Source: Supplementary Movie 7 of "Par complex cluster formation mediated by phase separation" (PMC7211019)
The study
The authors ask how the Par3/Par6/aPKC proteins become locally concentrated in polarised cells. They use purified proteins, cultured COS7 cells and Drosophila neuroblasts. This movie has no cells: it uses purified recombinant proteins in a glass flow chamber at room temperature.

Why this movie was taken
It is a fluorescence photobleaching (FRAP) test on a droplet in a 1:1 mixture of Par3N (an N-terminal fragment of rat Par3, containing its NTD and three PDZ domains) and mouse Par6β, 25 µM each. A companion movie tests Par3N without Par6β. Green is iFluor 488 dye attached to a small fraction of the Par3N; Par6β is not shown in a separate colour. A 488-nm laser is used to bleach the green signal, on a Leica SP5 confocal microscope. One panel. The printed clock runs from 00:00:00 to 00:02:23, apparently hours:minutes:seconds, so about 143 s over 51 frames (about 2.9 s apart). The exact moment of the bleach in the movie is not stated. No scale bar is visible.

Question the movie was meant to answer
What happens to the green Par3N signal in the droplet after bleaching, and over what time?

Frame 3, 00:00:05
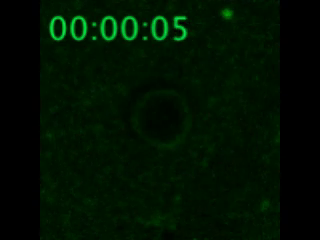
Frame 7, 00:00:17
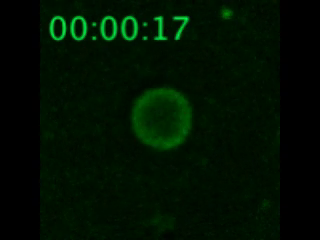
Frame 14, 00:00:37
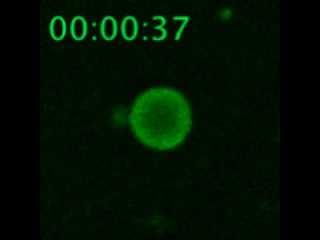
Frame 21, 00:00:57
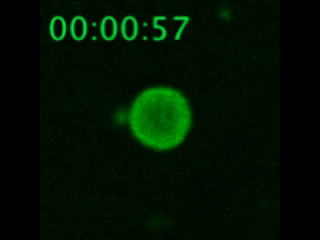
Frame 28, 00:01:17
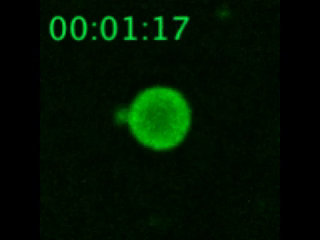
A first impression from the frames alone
The droplet's edge takes more than 100 s to refill, suggesting that Par3N entry, and not only movement inside, limits exchange. Seen: after the whole cross-section is bleached, the rim climbs gradually from very faint at 5 s to about 117 s instead of jumping to its final level, while an inward gradient is present throughout. Established: if internal diffusion alone were slow, the boundary layer should equilibrate with the solution almost at once; if entry alone were slow, the interior should stay even. Inference: two brakes act together. The outer one could be sparse supply of dilute Par3N to a strongly concentrating droplet, slow capture at the interface (Par3N oligomers needing to find free NTD or PDZ/Par6 sites), or both. An interfacial resistance in a Par condensate would matter because it would let a cortical Par patch retain its contents without a membrane barrier. Optical blur of a thin bright shell with dark surroundings also lowers the apparent rim, so blur must be excluded.

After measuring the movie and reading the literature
Bleached Par3 droplet's edge refills slowly, cause unresolved
In both whole-droplet bleaching movies examined (2 of 2 droplets, with and without Par6), even the outer layer takes about two minutes to brighten, but the movies cannot tell whether a brake at the surface, scarce supply from outside, or slow and uneven movement inside is the cause.

Not testable here, and decisive: a radius series at one composition, and half-droplet bleaches on unclipped data.

When a whole Par3N/Par6 droplet is bleached, fresh Par3N must arrive from solution, cross the surface and mix inwards. The first reader saw that even the outer layer brightens slowly and proposed entry as a second brake. The slow rim is real in 2 of 2 droplets examined: Par3N with Par6 and Par3N alone. In the first, the signal just inside the edge climbs from about 25 to 193 grey levels by 114 s while the centre lags throughout. A layer several blur widths deeper also rises gradually, so lateral blur is not the cause.

Two details weaken. The levelling-off near 117 s coincides with a focus change, and the pre-bleach droplet is clipped, so the rim's target is unknown; the published recovery is about half at 145 s.

Does a slow rim mean slow entry? Not by itself: a layer five pixels deep must still be reached by diffusion. Uptake follows the square root of time far better than a line, as internal limitation predicts, although the uncertain bleach end leaves room for a mild brake. Simple one-species diffusion with free entry fails in both movies, but so does adding only an entry barrier. Once every model also receives a uniform signal, the result is split: with Par6 the entry model wins at 2 of 3 assumed plateaus, with weak barriers; without Par6 two mobilities win at 3 of 3. No model fits to noise, and another formulation gave a stronger entry term. The authors' partial bleaches hint at somewhat faster internal movement than my fits, which also counts against a purely internal limit.

I therefore prefer mainly internal limitation with a minor entry brake, at about 45%. Supply from solution and interface resistance enter as the same term at one radius and cannot be separated. The dark halo outside the droplets does not refill, so it is not proof of depletion. Seen: the kinetics. Untested: the cause, and anything about cortical Par patches.

The paper plots whole-droplet recovery only; Supplementary Fig. 2 shows gelling. In the peer-review file the authors already argue that internal mobility exceeds exchange with the outside. A rising boundary concentration after full bleaching is known for PGL-3 and coacervates and was explained without an interface term. What remains new is only another protein showing it.

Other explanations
1. Dilute-phase supply limit as main brake, about 25%. R^2*P/(3*D_out) with R about 1.75 um and assumed D_out 50 um2/s gives about 2 s for P=100 and 20 s for P=1000 (assumed values, not measured). For: large P is plausible; LAF-1 about 1190. Against: the dark halo round both bleached droplets (3-8 levels) does not refill, the far background falls to meet it, which fits bleached glass-adsorbed haze better than depletion.
2. Interface resistance, about 12%. Enters as the same boundary term as rival 1 for one radius. For: the Movie 7 fits above. Against: Biot ranges from 1.6 to 58 with model choice.
3. Distinct fast and slow Par3N pools as the main cause, about 10% on its own. For: Movie 6, 3 of 3 plateaus. Against: Movie 7, 1 of 3.
4. Lateral blur alone, under 3%: deep layer and blur-convolved fits exclude it. Axial blur is poorly constrained (2-14 px).
5. Imaging loss or display scaling alone, about 5%: clipping is real; a loss term changed nothing (12.69 v 12.73).

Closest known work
Nearest: PMC8580480 (opened). Whole-droplet FRAP of PGL-3 and coacervates; concentration just inside the interface rises with time and is modelled by inside and outside diffusion plus partitioning with no interface term; warns of edge optics, notes a fast uniform recovery of unknown cause, cannot exclude interface resistance. Left as new: only that Par3N and Par3N/Par6 droplets show the same pattern.
PMC11424094 (opened): timescales for supply, inside mixing and interface; LAF-1 recovers uniformly, unlike here.
PMC13645380 (opened): two mobility species, pore-mediated exchange; DNA nanostars.
PMC9758202 (opened): half-bleach test of interface barriers; other proteins.
PMC7211019 (source, opened): peer-review Figures I and VIa as above.
No Par-specific radial FRAP analysis found in the searches made.

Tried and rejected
Blur-only (rejected: deep layer). Plateau at 117 s as equilibration (rejected: focus change). Halo as proof of depletion (not supported). Imaging-loss term (no effect).
My earlier preference for two mobilities rested partly on unmatched fits: in a check the entry model with a uniform term (5.1, 5.2) actually beat two mobilities without one (8.2, 6.4), and the a check two-mobility fit needed an implausible plateau (about 1350). The matched run gave a split result, so that claim is narrowed. Synthetic tests in checks separate entry from two mobilities when the model family is correct (9.7 v 2.0; 5.4 v 2.1); for true simple diffusion all models fit, as they should; the real data fit none to noise, so this power does not carry over fully. Several parameters sat at bounds and some richer fits did not fully converge (Movie 6, plateau 260: entry 5.46 above free entry 5.29), so D and Biot are not measurements. A check stopped early and was redone.

